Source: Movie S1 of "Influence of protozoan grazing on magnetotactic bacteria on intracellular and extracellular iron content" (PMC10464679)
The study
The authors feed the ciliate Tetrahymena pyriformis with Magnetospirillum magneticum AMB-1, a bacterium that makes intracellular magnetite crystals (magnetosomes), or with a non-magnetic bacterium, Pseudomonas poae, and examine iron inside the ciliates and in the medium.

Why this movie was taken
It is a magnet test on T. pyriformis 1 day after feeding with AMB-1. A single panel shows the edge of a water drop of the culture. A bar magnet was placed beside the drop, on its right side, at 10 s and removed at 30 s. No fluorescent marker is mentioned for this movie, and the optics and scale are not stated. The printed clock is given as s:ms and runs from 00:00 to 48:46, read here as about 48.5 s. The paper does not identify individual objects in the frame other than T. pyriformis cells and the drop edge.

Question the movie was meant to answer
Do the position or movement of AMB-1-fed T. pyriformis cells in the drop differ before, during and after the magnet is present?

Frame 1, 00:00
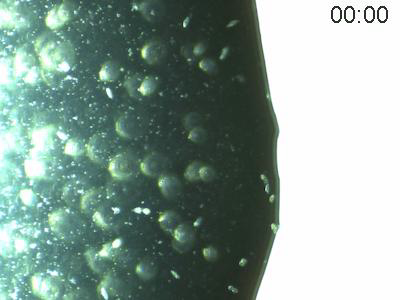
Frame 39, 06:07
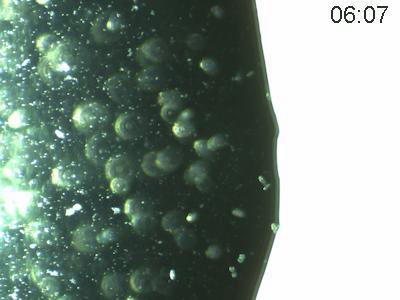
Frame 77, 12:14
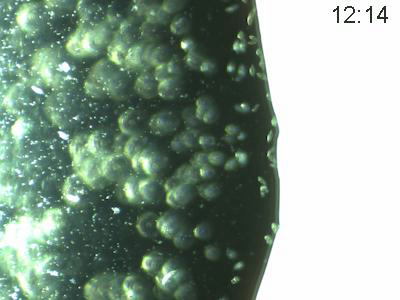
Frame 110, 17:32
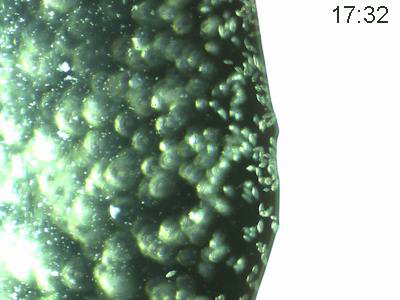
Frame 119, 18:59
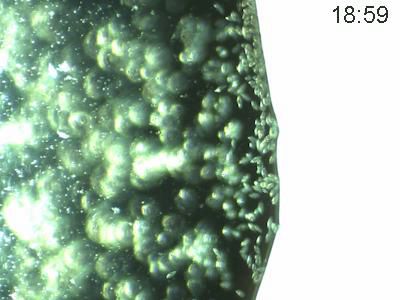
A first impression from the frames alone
The 'immobile' body holds its place but seems to change its long-axis direction, so it may be an anchored or hovering cell that acts as a compass. Seen: an elongated bright body keeps nearly the same position among fixed specks, but its axis differs between frames. It slopes one way at frame 1, the opposite way at about frames 35-52, and lies near parallel to the edge at about frame 61. It then holds the first slope from about frames 70 to 113 and lies close to perpendicular to the edge from about 122 to 170. It varies again after release and is near parallel to the edge at frames 286-304. The notes treated it as inert and never followed its angle. Its variation looks smaller during exposure than before or after. Inference: a ciliate attached or hovering at one point could show magnetic torque without translation, wall sliding or crowding. Its steadier angle, roughly across the axis of the streaming crowd, would then be unexpected. Passing cells overlap it at times (for example frames 174 and 243), several cells could use the same site, and motion blur could flatten it.

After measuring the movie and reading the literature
Two anchored bodies pivot in place near magnet
Two cell-sized bodies that look motionless in a drop of magnetically loaded ciliates are really pivoting about fixed points, but whether the magnet turns them was not shown.

Untested first: there is no film of non-magnetic cells, the field direction was not measured, and I could not confirm the reversal times in Movie S2. The cause of the turning is therefore open.

What is seen is clear. The body noted as immobile stays among fixed specks while its long axis moves smoothly through intermediate angles. Drift is at most 0.4 px and a fixed elongated speck keeps its axis. The reader's sequence of slopes is right. A second body does the same, so 2 of 2 measured bodies turn in place. Until frame 187 each centroid moves on an arc as the angle changes, so each pivots about an off-centre point. Being held to a surface, and being alive, are inferred.

The compass reading is not supported for the reader's body. Its axis lies 62-79 deg from the local stream throughout exposure and drifts by about 100 deg. It is steadier with the magnet only against frames 24-62; in frames 1-23 it turns at a similar 7 deg/s, though from few pairs. It turns again near the end, with the magnet stated to be removed.

The second body is less clear. It holds 26-27 deg from the stream from frame 51 to 154, and its steadiness during exposure reaches p=0.013 in one test, helped by filled gaps. That speaks for some alignment in 1 of 2 bodies. Against it, it was as steady before streaming, and stationary bodies in Movie S2 did not flip in 9 of 10 comparisons across nominal reversals.

Two further results count against simple accounts. Net streaming begins at about 6.5-8 s, before the stated 10 s, next to the largest turns of both bodies, so the field may have arrived early. And turning was not faster when passers-by were near, so collisions are not supported as the driver. After the crowd leaves, both bodies lie on the other side of the pivot, but few frames show them during the sweep, so a new occupant is possible.

The paper's text and Figure 1A report attraction and reversal of cells, not anchored ones. Tetrahymena held at a water-air interface, still beating and changing orientation, are known. I judge this a real, mostly ordinary behaviour of held cells, with magnetic steering unproven. Held AMB-1-fed and P. poae-fed cells in a slowly rotating uniform field would decide it.

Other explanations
1. Anchored compass turned by magnetic torque: ~15%. At best 1 of 2 bodies (B) fits: steady 26-27 deg from the stream at 51-154. A does not. S2 leans against (9 of 10, reversals unconfirmed).
2. Dead or passive body on a tether, turned by flow or collisions alone: ~17%. For: both lie on the other side of the pivot after the crowd leaves. Against: B points nearly upstream during exposure (219-233 deg, stream ~61-68 deg, to 154) and its 13-37 deg bearing after release does not follow the weak later stream; no link to passers-by.
3. Several passers-by, blur, vibration or exposure change: ~3% for frames 1-187, excluded by smooth turns and fixed specks. A new occupant after 187 is a separate open risk, ~25%.

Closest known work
Nearest opened: PMC3794946 (opened in passages), Tetrahymena thermophila trapped at a water-air interface, slowed sharply, still beating, changing position and orientation. Left as new: a measured off-centre pivot in 2 bodies, in a drop of AMB-1-fed T. pyriformis.
PMC10464679 (opened): the same cells turn when the field is reversed; no anchored cell followed.
PMC8622496 (opened in passages): T. pyriformis gathers at interfaces, with stationary cells there; no angles.
PMC6284593 (opened in passages): cilia touching a wall nearly stop, cells slide or stop; no pivoting.
PMC9365388 (search result only, not opened): confined magnetotactic bacteria, surface interaction against magnetic torque; bacteria, not ciliates.
PMC12517402 (search result only, not opened): immobilised Tetrahymena used to track cilia.

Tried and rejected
Crowd axis by structure tensor: near-vertical also before the magnet, matching lit crescents, so not used as a field direction; streaming cross-correlation used instead. Coupling of A and B: rate correlation -0.72 overall, but -0.95 in the first 70 frames and -0.19 after, one episode. S2 reversals not found by time-mirror or linking. Passers-by as driver of turning: no link. Speck 65,66 reads a false ~95 deg at 155-165, dropped as a control. My first report said A was ~45 deg off the stream late in exposure; with local streaming it is 62 deg, on weak flow.

